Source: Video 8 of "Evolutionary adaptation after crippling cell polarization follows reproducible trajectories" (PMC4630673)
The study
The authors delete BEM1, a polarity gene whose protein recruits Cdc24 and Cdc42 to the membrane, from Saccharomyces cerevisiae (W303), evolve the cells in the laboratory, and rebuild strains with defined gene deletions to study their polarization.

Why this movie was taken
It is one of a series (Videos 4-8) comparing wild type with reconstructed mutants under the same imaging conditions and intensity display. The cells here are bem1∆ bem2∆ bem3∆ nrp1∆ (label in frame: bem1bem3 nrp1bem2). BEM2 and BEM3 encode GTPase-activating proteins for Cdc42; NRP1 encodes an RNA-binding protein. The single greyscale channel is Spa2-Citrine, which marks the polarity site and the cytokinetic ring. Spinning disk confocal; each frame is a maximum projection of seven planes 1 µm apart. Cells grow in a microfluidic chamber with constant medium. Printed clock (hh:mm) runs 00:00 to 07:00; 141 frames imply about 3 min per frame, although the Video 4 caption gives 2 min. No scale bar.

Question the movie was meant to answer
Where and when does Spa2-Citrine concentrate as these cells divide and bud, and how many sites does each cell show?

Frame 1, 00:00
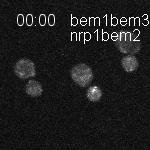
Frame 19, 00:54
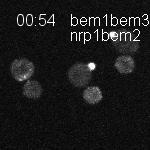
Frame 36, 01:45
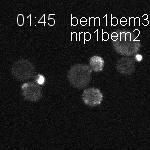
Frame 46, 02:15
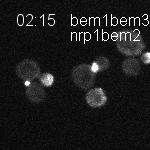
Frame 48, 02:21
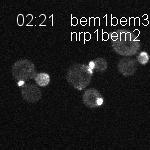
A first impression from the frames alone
An intense, body-depleting Spa2 site is held for about half an hour, then fully collapses without a bud. Frames: a focus is intense from 00:51 to about 01:15, weakens by 01:24 and is gone by 01:27. The cell body dims while the focus is strong and brightens again as it fades. No rival of similar strength takes the Spa2, so simple competition does not explain the loss. Knowledge: in yeast with Bem1, a dominant site normally leads to a bud, although pre-Start sites can be metastable. Inference: without Bem1, the amount of Spa2 captured does not define commitment; a second event, perhaps G1 CDK activation, may have to arrive while the cluster exists.

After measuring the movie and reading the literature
Strong yeast growth site fades without a bud
In one yeast cell lacking the polarity scaffold Bem1, a strong growth site lasted about half an hour and vanished without a visible round bud; the same place lit up again 1.7 hours later and then lost to another site that did bud.

The tests that would decide this finding could not be run: there is no septin, Whi5 or Cdc42-GTP marker, no brightfield and no unprojected stack. What follows rests on one cell in Video 8, plus one similar event in Video 6.

Yeast normally gathers polarity proteins at one place and buds there. In this Bem1-less quadruple mutant, the upper large cell is less decisive. With the label's thin strokes masked, its upper-left Spa2 site rises at 00:48-00:51, saturates the display, weakens from 01:18, and drops from 1638 to 21 units between 01:24 and 01:27. No round bud is seen. The central observation is right.

Two parts need correcting. The body dims clearly for only about two frames, recovers while the site is still saturated, and ends 40% brighter than before, so 'body-depleting' is weak. And the outline becomes pointed at the site and stays so for over an hour. I put the local excess at about 2.5-4 px only, because other directions on the left side also moved and some pointing was present beforehand.

The longer history explains more. A weaker focus sat on the opposite flank just before. That flank flashed again in the frame of loss at less than half the strength, so a rival was present though it did not hold. At 03:12 the same upper-left place lit again for about 1.7 hours, until an upper-right rival budded. In Video 6 a site strong for about 50 minutes vanished within one 2-min step, with a weak focus on another flank next. That site did not relight in what I examined, so re-use is 1 of 2. Sampled wild-type frames gave no clear case, a weak negative.

The likely reading is metastable, abortive polarization. The two measured losses fit the view that a strong Spa2 site alone does not guarantee a bud, but I chose them because they failed, so they give no rate. The proposed G1 CDK step is untested here; metastable pre-Start sites and stable sites after Cdk1 activation are known from optogenetics (PMC5536948).

The source paper says bem1∆ polarization is often abortive, draws a spot that vanishes and returns, and pools spot-free time after the first spot in this mutant. Its Figure 4A points to this very place during the second episode. PMC13434654 reports unstable poles and repeated attempts in Bem1/Cdc24 lipid-binding mutants. Left unreported, in what I read, is one cell's return to an abandoned, pointed site. That is a small addition to a known behaviour.

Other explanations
1) A tiny bud or projection formed, stalled and lost Spa2 (about 20%). For: pointed outline persisting after the focus is gone. Against: no round bud; part of the edge shift is whole-cell movement or was already present. The test (septin marker, brightfield) is unavailable.
2) The second episode is a neck ring of such a mini-bud (under 10%). Against: it lasts about 1.7 h, fluctuates and coexists with rivals; the authors label it 'site of polarisation'.
3) Simple competition. A weaker rival (1244-1708 against 2.7-4.5k) appears in the frame of loss and does not hold the Spa2; the Video 6 loss also has a weak rival one frame later. At 2-3 min sampling I cannot order cause and effect, so competition may contribute. The final loss fits competition.
4) Artefact (about 5%). Bleaching: the body brightens. Saturation hides the peak, not the loss. Focus or z movement: the body stays visible and the flank lights in the same frame, but the unprojected stack is not available and rising total signal suggests some z change. Label: masked.

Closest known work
PMC4630673 (source, opened): abortive Spa2 polarization in bem1∆, and zero-spot time after the first spot in this quadruple mutant. It is the nearest; left as new is only one cell's re-use of a lost site with a pointed outline.
PMC13434654 (opened, passages): bem1-lip cdc24-lip cells, Sec3-GFP; 38% have an unstable pole; one example makes two attempts before budding, others never bud. Same: a pole is lost before a bud and retried. Differs: point mutants and another marker; it ties G1 cyclin-Cdk1 to correction.
PMC5536948 (opened, passages): before cell-cycle entry, recruited Cdc24 gives a metastable Cdc42 pool that appears Bem1-independent; after Cdk1 activation a stable site buds. Differs: optogenetic, Bem1 present.
PMC4728132 (not opened, search abstract): several Cdc42 clusters resolve quickly to one by competition; there the loss is to a winner.

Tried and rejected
A round bud hidden by the label: not seen once strokes are masked. Bleaching or defocus as the cause of loss: not favoured. Strict focus-body exchange: not supported (correlations -0.37 and 0.06). A purely local edge displacement of 5.6 px, as in my first draft: withdrawn, because neighbouring directions moved by 2.5-2.8 px and the 150-degree radius was already 17.5 px in frames 14-17. Area and solidity of the outline not used, because the mask cuts the cell against its neighbour. Not done: scoring every site's outcome across Videos 5-8, and measuring the edge at the Video 6 site. Not possible with these data: septin, Whi5, Cdc42-GTP and the unprojected stack.

